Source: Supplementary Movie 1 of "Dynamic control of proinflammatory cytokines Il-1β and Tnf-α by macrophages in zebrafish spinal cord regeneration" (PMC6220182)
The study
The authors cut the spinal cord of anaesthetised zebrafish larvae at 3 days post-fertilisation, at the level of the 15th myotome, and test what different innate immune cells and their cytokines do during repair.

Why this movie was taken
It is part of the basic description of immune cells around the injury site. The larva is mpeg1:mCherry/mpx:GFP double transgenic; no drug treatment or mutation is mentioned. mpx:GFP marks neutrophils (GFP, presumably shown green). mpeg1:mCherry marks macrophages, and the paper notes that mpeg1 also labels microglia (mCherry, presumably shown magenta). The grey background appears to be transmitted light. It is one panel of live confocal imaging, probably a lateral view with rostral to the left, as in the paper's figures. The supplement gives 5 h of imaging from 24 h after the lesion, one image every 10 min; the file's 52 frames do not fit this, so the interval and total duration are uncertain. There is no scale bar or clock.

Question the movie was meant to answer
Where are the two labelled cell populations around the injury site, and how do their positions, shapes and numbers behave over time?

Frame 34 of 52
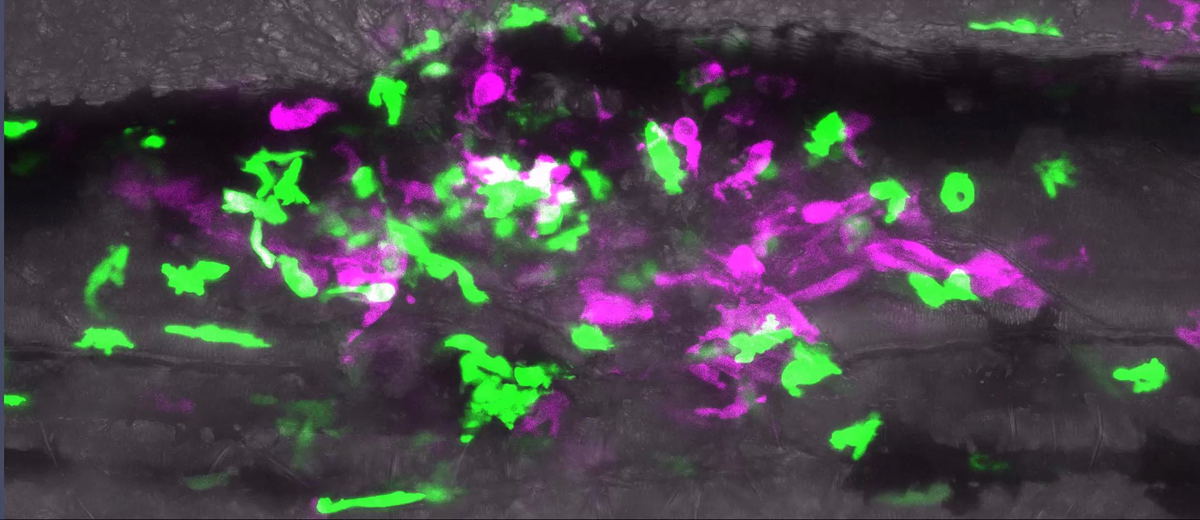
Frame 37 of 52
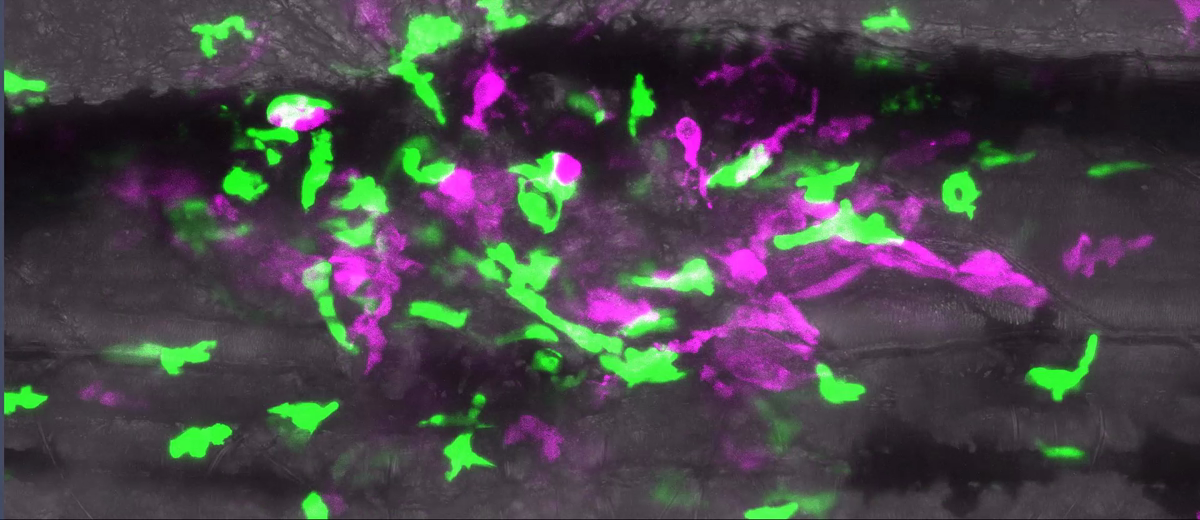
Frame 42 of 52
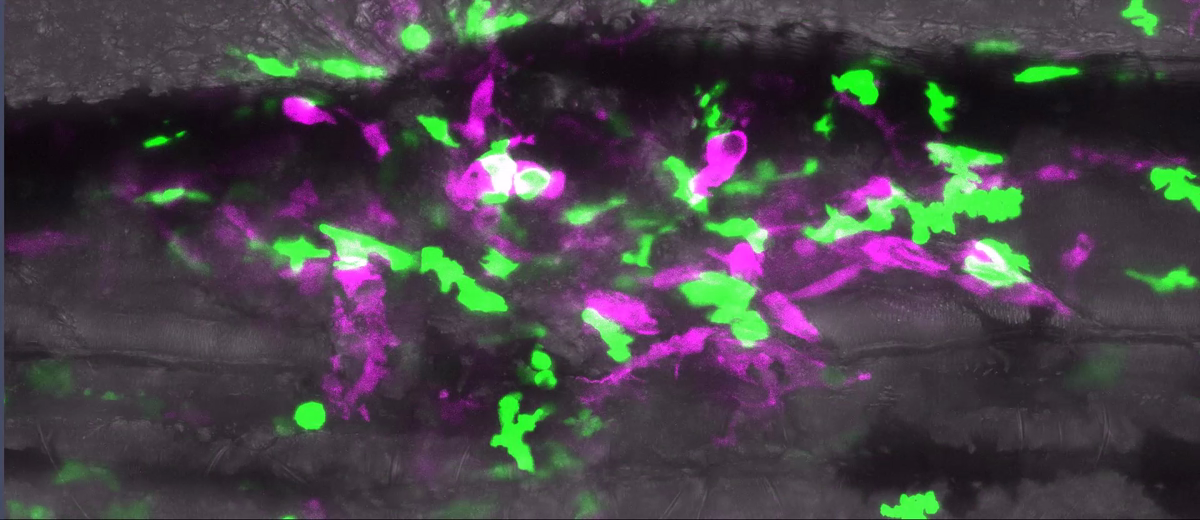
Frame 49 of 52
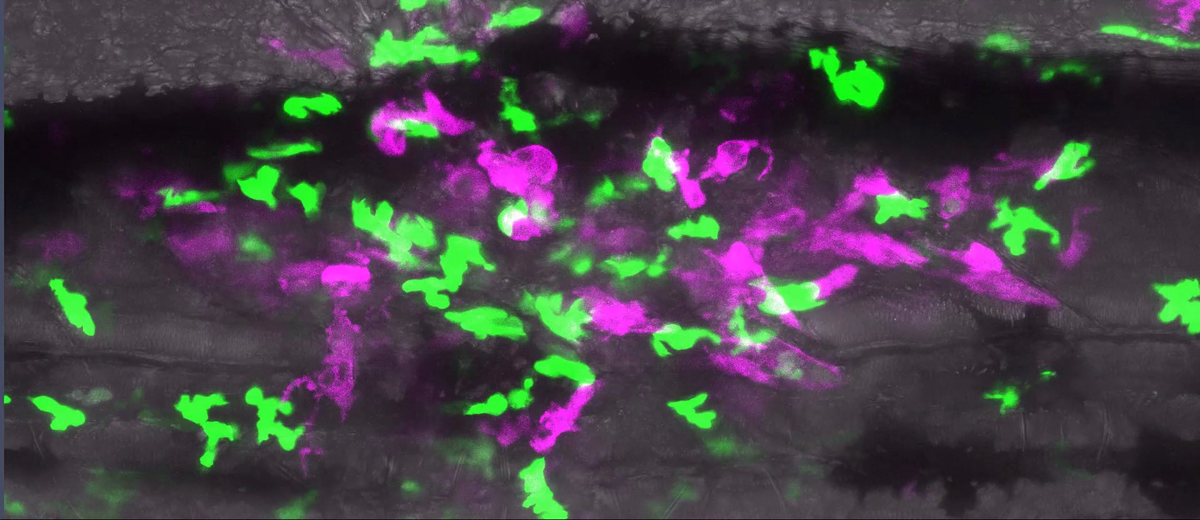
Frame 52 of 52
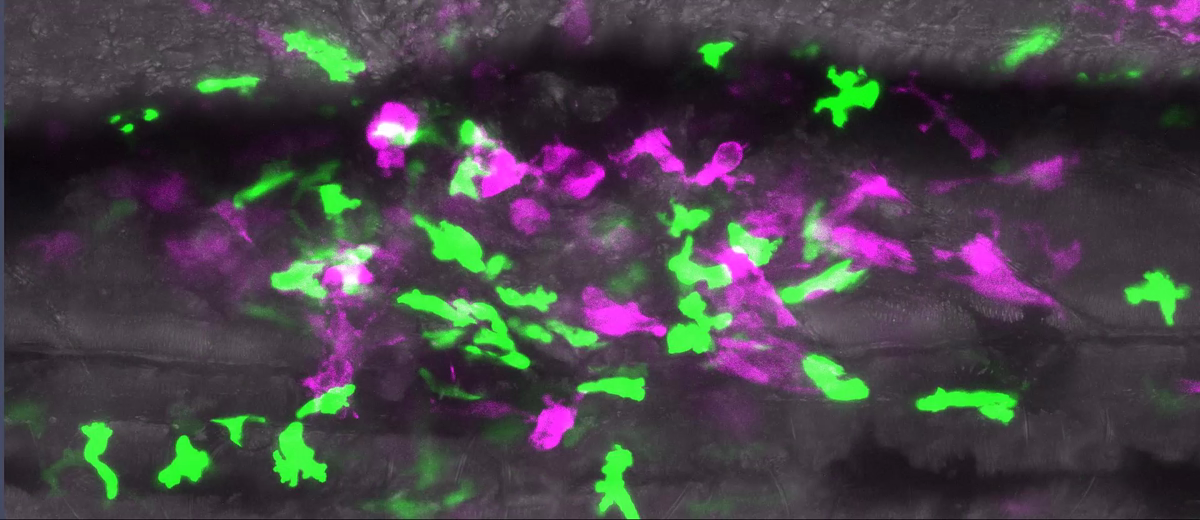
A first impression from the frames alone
Arrest, then neutrophil pile-up, then a macrophage with a fading neutrophil-labelled inclusion. After the long arrest, neutrophils converge and form a large mass at the same place (41-43). As they clear, a macrophage with compact neutrophil-labelled bodies inside its outline appears (46-47), and the inclusion shrinks, dims and disappears by 50 while nearby neutrophils stay bright. This order suggests arrest attracting neighbours and then clearance. Quenching of GFP in an acidifying phagosome is established and would explain the fading. The crowd hides the uptake, so the inclusion may come from another neutrophil.

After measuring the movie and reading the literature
Parked neutrophil is mobbed, then macrophage holds fading remains
In one event beside a cut zebrafish spinal cord, a neutrophil that had sat still for over 30 frames was touched by a macrophage-type cell, briefly mobbed by other neutrophils and not seen again, while a macrophage-type cell at that spot carried green material that faded by about 40 % per frame.

This is one event in one larva. Enclosure in depth, phagosome acidity, the identity of the ingested material and the cause of the crowd could not be tested.

One neutrophil stops in sparse tissue caudal and dorsal to the lesion. From frame 8, perhaps 4 or 5, to frame 40 it stays within a few pixels as a rounded, often ring-shaped cell. Single neutrophils touch it at frames 18-32 and magenta cells at 24-26, 29 and 32, with no crowd following.

At frames 38-40 a magenta cell presses against it and its outline becomes angular. At 41-43 neutrophils cover the site: green in the surrounding shell rises from 0.01 to 0.52, a density met at 0.01 % of caudal place-times, though denser crowds occur in the lesion core. The crowd thins at 44-46, leaving fragments, and the arrested cell is not seen again. A magenta cell, already there in the crowd, carries several green bodies at 46 and one main body at 47-49, less than half the arrested cell's diameter. Its green excess falls 125, 74, 42 over those frames while that cell's magenta, background position and sharpness hold, and another neutrophil stays bright. At 50 a trace remains, but magenta drops too; at 51 the cell has moved off.

The observation is confirmed, with a corrected order: the macrophage-lineage cell is present before the crowd. The interpretation is partly supported. Uptake of neutrophil material is likely, but the expected magenta dip over the body is inconsistent (present at 48, absent at 49 by aperture), and material shed onto the cell is not excluded. A visitor could be the source. 'Arrest attracts neighbours' is weak: over 30 frames of arrest drew no crowd, and 1 of 3 parked cells inspected drew one. 'Macrophage contact triggers the crowd' is also weak: 1 of 4 contact episodes of this cell.

The source paper uses the movie to illustrate influx; I found no swarming or neutrophil uptake in the text passages, Fig. 1, peer-review passages or supplementary legends read. Rounded, arrested pioneer neutrophils that seed swarms are established in zebrafish tailfin (PMC8298094), with joining about 36 minutes after arrest. Macrophage engulfment of ablated neutrophils is reported in larval cord injury (PMC13560386). What remains new is a single combined sequence at a cord lesion with a long delay and contact beforehand. Photoconverting parked neutrophils, with z-stacks and a count of crowds after contact versus none, would test it.

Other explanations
(1) Magenta-cell contact or cell damage first, crowd second: contact jumps at 38, three frames before the crowd. Against: contacts of this parked cell at 24-26 (651-877 px), 29 (406) and 32 (572) led to no crowd, and the parked cell at (312,425), touched by a magenta process at 43, drew one visitor. About 20 % as cause.
(2) Inclusion comes from a visiting neutrophil and the arrested cell crawled away: neutrophils leave at 44-46 and identity is hidden. About 40 %.
(3) Chance crossing on a travelled route: single visitors pass at 18-32 (shell up to 0.25), but 41-43 reaches 0.31-0.52. About 15-20 %.
(4) Shed neutrophil fragments lying over the magenta cell and fading outside it (fragments that lose fluorescence: PMC8298094). The inconsistent magenta dip leaves this open. About 17 %.
(5) Focus shift, bleaching or drift: background shift at most 0.3 px, sharpness constant, same-cell magenta stable to 49. Below 3 % for frames 47-49; frame 50-51 loss may be partly the cell moving away.

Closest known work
Nearest: PMC8298094 (passages read), Isles 2021, mpx:GFP tailfin: one neutrophil rounds, stops and becomes the swarm centre; it is not apoptotic beforehand and releases material; debris loses fluorescence. Same: rounding, arrest, convergence, fragments. Differs: first neutrophil joins 36 +/- 7 min after arrest, within 6 h of injury; here over 30 frames, stated as about 24 h after cord cut, with an mpeg1+ cell touching before and holding green material after. PMC7372224 (passages read), Poplimont 2020: swarms relayed by calcium and Cx43; dying neutrophils ejected from clusters; what ends swarms is left open. PMC13560386 (passages read), larval cord injury: macrophages engulf ablated neutrophils. Not opened, listing only: PMC5105078 (neutrophil apoptosis, then clearance by phagocytes), PMC7604347 (larval heart injury). What is left as new: one example of the combined sequence at a cord lesion, with a long delay and contact before the crowd.

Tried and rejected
Drift, defocus and general fading: tested on background texture, same-cell magenta and another parked neutrophil, rejected for frames 47-49. Repeated or spliced frames: frame differences 12.9-16.5, none. Chance crowding: compared with every place and time. 'Arrest attracts swarms' as a rule: 1 of 3 parked cells, not supported. Enclosure by magenta dip: inconsistent, not established. Could not run: z-position, single-cell tracking through the saturated crowd, any test in Movie 2 (no neutrophil channel).

